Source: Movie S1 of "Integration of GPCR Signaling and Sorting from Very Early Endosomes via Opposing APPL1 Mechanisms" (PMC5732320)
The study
The authors examine how G-protein-coupled receptors are sorted and signal after internalisation, and test what the endosomal adaptor protein APPL1 does in this. Their main receptor is the human luteinizing hormone receptor (LHR).

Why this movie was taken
It is the control (scramble siRNA) for a comparison with APPL1-depleted cells. HEK 293 cells stably express LHR tagged on its extracellular end with super-ecliptic pHluorin (SEP), a pH-sensitive GFP that is bright at neutral pH outside the cell and quenched inside acidic vesicles. Cells were treated with LH (10 nM) and imaged live at 37°C by total internal reflection fluorescence microscopy, which shows mainly the membrane near the coverslip. Single greyscale panel; brighter means more unquenched receptor. Imaged for 1 min at 10 frames per second, shown at 30; the paper's matching analysis was done 5 min after ligand addition. No scale bar or clock.

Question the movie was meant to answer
How does receptor fluorescence at the cell surface behave over time and space in hormone-treated control cells?

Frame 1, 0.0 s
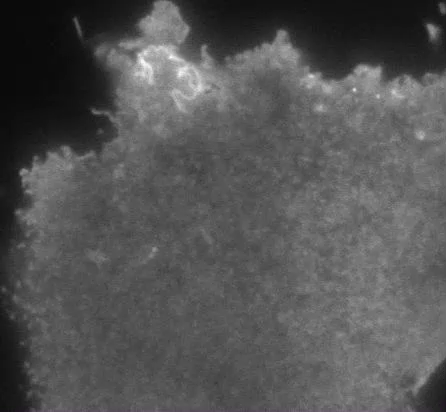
The basal membrane of HEK 293 cells is carrying a large pool of LH receptor, whose SEP tag faces the neutral medium and therefore fluoresces. In this receptor's known cycle, LH binding activates Gs and raises cAMP. The receptor then enters through clathrin-coated pits into small, very early endosomes, where it can signal again, and much of it recycles to the surface. APPL1 is implicated in that return step, so this control provides the baseline. An acidic vesicle fusing with the membrane should unquench SEP as a sudden spot that fades as receptors diffuse away, whereas a clustered pit should appear more gradually and persist.

At this moment, after LH addition, much receptor remains at the surface, spread as a finely mottled sheet across the adherent membrane rather than gathered into many discrete clusters. The scalloped free margin bears small protrusions and thin, filopodium-like processes that also carry receptor. Near one lobe, curved bright ridges are probably folded or ruffled membrane, where stacked membrane adds signal without necessarily concentrating receptor. A few compact spots near the margin and fainter patches in the interior could be fusing vesicles, receptor clusters or small folds; only their lifetimes can separate these.

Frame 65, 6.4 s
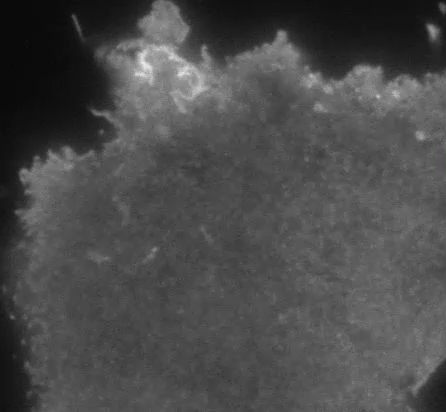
The cell keeps most of its LH receptor on the surface, and over these six seconds only a few sites change. One of the compact spots near the margin weakens steadily while drifting slightly inward, and only a faint remnant is left by 6.4 s, while its neighbour persists. A gradual loss with no widening argues against receptors bursting out of a fusing vesicle. The spot was more likely a receptor cluster, perhaps a clathrin-coated pit or vesicle leaving the evanescent field or acidifying. In the nearby interior, a faint spot present from the first frames stays put and weakens slowly without disappearing, which likewise suggests a cluster or small fold rather than a delivery.

Deeper in the adherent membrane, a curved streak emerges from about 4 s, and older patches sharpen into short streaks, probably membrane folding or shifting against the glass. The sheet dims by about 14% in the interior and 6% near one edge, more likely from photobleaching than internalisation, which takes minutes.

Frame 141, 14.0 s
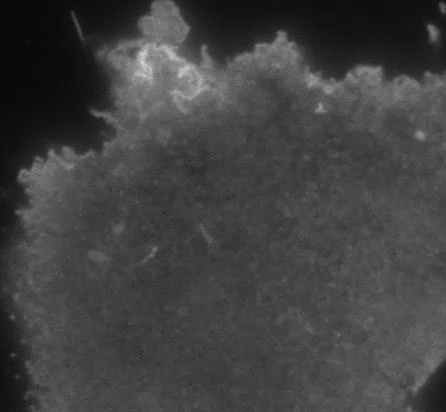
The cell gives its first clear sign of releasing receptor at one surface site, while the main pool stays put. Close to the scalloped margin, a small, sharp receptor spot keeps its size until about 10.9 s, then within some 0.3 s spreads into a wider halo carrying about twice the spot's total signal, and is gone by 11.5 s. A recycling vesicle held at the membrane and then opening would do this, as SEP unquenches and receptors diffuse away; in a similar assay with the related FSH receptor, such bursts are read as vesicle opening (PMC7734412). The spread is uneven, so a collapsing fold is not excluded. A broader patch beside it fades slowly, more like a fold or loosening cluster. Two spots slightly farther in persist; one sharpens into a three-armed shape, suggesting a fold or membrane structure rather than a single vesicle.

Deeper in the cell, a streak gathers over about 1.5 s into a compact spot at its end, brightest near 9 s, which then broadens and fades slowly. This slow build-up as the streak is lost fits a retracting fold better than fusion. By 14 s the interior has lost about 30% of its signal but one edge only about 13%, so the edge either bleaches less or receives unbleached receptor.

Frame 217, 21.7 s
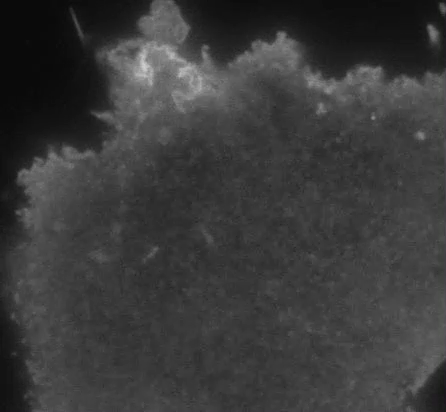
The cell may have just brought a vesicle of LH receptor to its surface. A small, sharp spot appears just inside the scalloped margin, between the two long-lived spots, within about 0.2 s at 19.7 s, on membrane that showed nothing before. It stays compact through 21.7 s, with no spreading halo and a nearly steady brightness. Either a vesicle that is only weakly acidic has moved into the evanescent field and docked, or a pore has opened and unquenched SEP while the receptors are still held together. Unlike the spot that burst near 11 s, this one has not yet released receptor, so how it ends should separate a delivery from a short-lived cluster.

Elsewhere the receptor pool hardly changes. The two neighbouring spots and the deeper streaks stay in place, as expected for stable folds or attachments, while one broad patch deep in the cell fades. The sheet continues to dim slowly, still most like bleaching.

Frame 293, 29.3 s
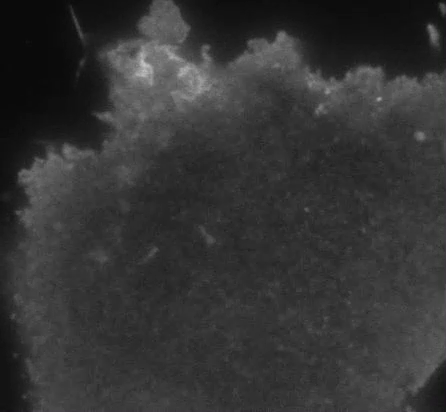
The cell appears to release receptor at several surface sites while the main LHR pool stays in place. The spot that appeared near the margin at 19.7 s draws out from about 22 s, then widens and dims between 22.5 and 24 s, leaving a faint remnant. The total signal around it rises by about two thirds as it spreads, which fits a held vesicle opening and releasing receptors.

A stronger candidate lies inside the cell's indented side, below the lobe: a sharp spot appears at 21.8 s, holds for several seconds, weakens, then at 28.0–28.5 s brightens and spreads into a wide, fading patch. That order, appear, hold and then burst, fits a vesicle that docks before it fuses, although membrane shifting nearby adds some signal. Another compact spot builds over about 4 s from 25 s nearer the scalloped margin, almost where the earlier spot burst, and stays; its slow growth fits a cluster or fold better. A faint interior spot appears at 28.7 s.

The membrane is also remodelling. A thin, filopodium-like process comes into view beside the lobe, probably by growing or settling onto the glass, and the lobe's ridges soften. The three-armed spot becomes a streak, so it is less stable than I suggested, and more like a shifting fold.

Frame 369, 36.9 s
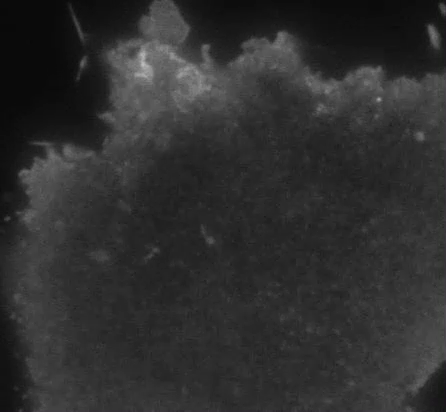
The cell's clearest receptor releases so far occur in its interior, where small spots appear abruptly, hold and then spread. The one seen at 29.3 s had stayed compact for about a second; at 29.5–29.7 s it widens, its total signal nearly doubling, and it is gone by about 30 s. A second, nearer the scalloped margin, appears at 34.0 s, keeps a steady size and brightness for two seconds, then doubles in total signal as it spreads at 36.0–36.3 s, and is almost gone by 36.9 s. A recycling vesicle that docks and then fuses would do this. A flash lasting only about 0.3 s, inward of the notch in the margin, also leaves a brief haze at about 35 s, and two fainter short-lived spots come and go at 30–33 s. By contrast, the compact spot near the scalloped margin has stayed for over 10 s without bursting, favouring a stable cluster or attachment.

On the indented side, a thin, filopodium-like process hardly visible at 29.3 s becomes clear from about 33 s and is longer and sharper by 34–37 s. It probably grew by actin polymerisation, although settling onto the glass would also brighten it. The segment beside the lobe brightens too, and a dot appears just off the margin by 34 s, perhaps a process tip touching down. The main receptor sheet otherwise stays in place.

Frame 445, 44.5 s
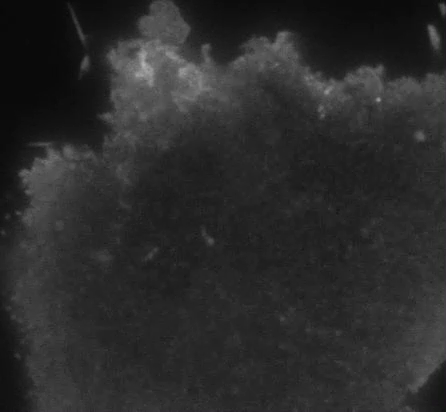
The cell is gathering LH receptor signal into small sites behind a notch in its scalloped margin, while most receptor stays spread over the surface. One site there brightens by 40.7 s, is sharpest around 42–43 s, then elongates slightly. Just deeper, a diffuse patch tightens over several seconds into two or three compact points. This gradual build-up fits receptor clustering, perhaps in clathrin-coated pits, or small folds settling near the glass, better than fusion, which should unquench SEP abruptly.

The nearby compact spot has now lasted about 18 s at nearly constant brightness, strengthening the case for a stable cluster or attachment. A fainter spot just inward of it is lost by about 39.4 s without a visible halo, so dispersal and departure from the evanescent field both remain possible.

The process on the indented side shows no clear further extension, and the lobe's ridges soften, probably as folded membrane relaxes.

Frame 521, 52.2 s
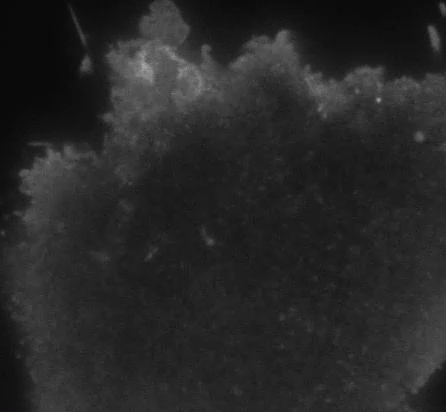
The cell probably delivers a vesicle of receptor deep in the adherent membrane. Beside a streak, a small, sharp spot appears at about 47.5 s, stays compact for nearly two seconds, then spreads from 49.3 s with its total signal rising by about 70%, and has almost faded by 50.5 s. The streak does not move meanwhile, so receptors dispersing from a docked vesicle that fuses explain this better than a shifting fold.

Behind the notch, one receptor-rich site brightens as it widens around 48.5–49 s, is a broad haze by 49.7 s and has lost its focus by 50.9 s. A loosening cluster or flattening fold would leave such a haze; the brightening also allows fusion, but the site's slow earlier build-up and elongated shape make that less sure. A pit pinching off should not leave a haze. The deeper points persist.

Another spot emerges between the notch and the long-lived spot at about 49 s and holds its brightness to 52.2 s. That long-lived spot has now lasted more than 25 s. The lobe's ridges form a rounded outline with changing detail, so they are still remodelling, and the process tip beside the lobe has broadened into a club, as if spreading on the glass.

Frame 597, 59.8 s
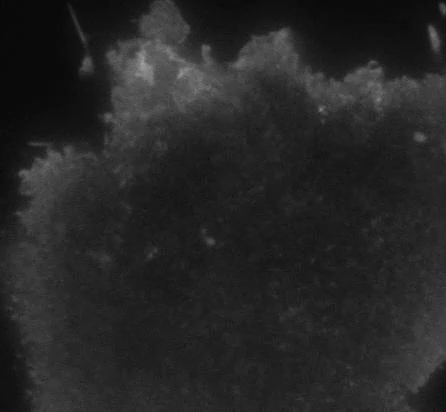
The cell probably releases receptor at two more interior sites while part of its margin ruffles. Deep in the cell, away from the streaks, a sharp spot appears at 54.0 s, holds its size and brightness for over two seconds, then spreads at about 56.5 s with its total signal more than doubling, and has nearly vanished by 58 s. A docked recycling vesicle that fuses fits this well, though the membrane there was already mottled. Inward of the notch, a smaller spot appears at about 54.3 s, spreads at 55.2 s and is gone within a second, at the same place as the flash near 35 s. Two deliveries at one site suggest a preferred docking place, although chance remains possible.

At the margin, a small curl rises from about 56 s, and the membrane around the long-lived spot brightens by about a third. The spot itself dims only slightly and is still visible at 59.8 s, so it is being overtaken by brighter surroundings rather than lost. The ruffle is probably actin-driven and brings more membrane near the glass. The spot's weaker neighbour fades by about 58 s, while a point behind the notch sharpens.

The lobe keeps its curved outline. After a minute, the main LHR sheet remains in place despite its slow dimming.

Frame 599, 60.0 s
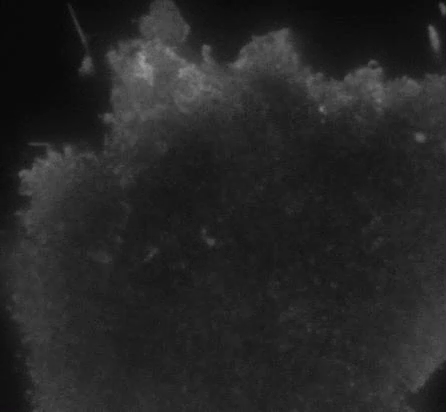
The cell does not visibly change its LH receptor distribution in this last 0.2 s: most receptor stays spread over the surface, and no new spot appears that would suggest a vesicle docking or fusing. The long-lived marginal spot is still there amid brighter membrane, and the point behind the notch and the compact sites deep in the cell hold their places.

Over the minute, this control cell kept a large surface pool while small sites turned over within seconds. The best candidates for receptor recycling are spots that appear abruptly, stay compact for up to several seconds, then brighten overall as they spread and fade; the spreading, rather than the first appearance, probably marks receptor release. Gradual or long-lasting sites more likely reflect clusters, pits or folds. Whether APPL1 drives any of these events cannot be judged from this cell alone; that needs event counts from many control and APPL1-depleted cells.

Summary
LH receptor cycles between the surface, where SEP fluoresces, and endosomes; in acidic vesicles SEP is quenched. From 0 to 60 s this cell keeps a broad surface pool while small sites turn over. The clearest events share one course: a compact spot, usually appearing within a few tenths of a second, holds, then brightens overall as it spreads, and fades within about a second or two. Spreading comes at about 11.2, 23, 28.2, 29.6, 35.0, 36.1, 49.4, 55.2 and 56.5 s, both near the margin and deep inside; the total signal rises about 1.7- to 3-fold. These are probably recycling vesicles that dock and then release receptor. Other sites change more slowly: one marginal spot dwindles over the first 9 s, and receptor signal gathers behind a notch around 40–43 s and disperses by 50.9 s. A marginal spot builds from 25 s and is still there at 60 s, partly masked as the edge ruffles, and another, slightly farther in, lasts the whole minute. Meanwhile the lobe's folds remodel, one thin process extends and another broadens at its tip. The sheet dims throughout, more in the interior than near the edges from the start.

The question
Largely answered for this cell. Over time, most receptor remains at the surface but its signal declines, to about a quarter in the interior and about half near one edge by 60 s, probably mainly by bleaching; the movie cannot exclude some net internalisation. In space, lasting signal concentrates in marginal folds, streaks and spots, while brief spots appear both near the margin and inside. Spreading halos are seen in the best fusion candidates (28.2, 29.6, 36.1, 49.4 and 56.5 s). A similar assay with the FSH receptor scores such bursts as vesicle opening (PMC7734412). The event list is a minimum for one cell, so it gives no reliable rate and no APPL1 effect. It lacks an unstimulated comparison, so hormone dependence cannot be judged.

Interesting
1. Receptor spots often wait for up to several seconds before bursting. A weakly acidic vesicle may dock and fuse later, or a pore may open first while receptors stay held, as reported for persistent events in neurons (PMC4217495). The rise in total signal at the burst favours later fusion, but flattening toward the glass could contribute. Test with a pH-insensitive second tag and rapid changes of outside pH.

2. Some sites may be reused. Two brief events occur at one interior place at 35 and 55 s, and a marginal spot builds from 25 s almost where another burst near 11 s. Confidence is moderate for the first and low for the second, because chance and membrane folds remain possible. Track sites in many cells with labelled clathrin and a docking marker.

3. The interior dims more than the margins, and the APPL1-siRNA companion film shows the same gradient. It is therefore unlikely to be peculiar to this cell. Unbleached receptors may diffuse in from the upper membrane, though uneven illumination could contribute. Test with fixed cells, a second membrane marker and photobleaching recovery.

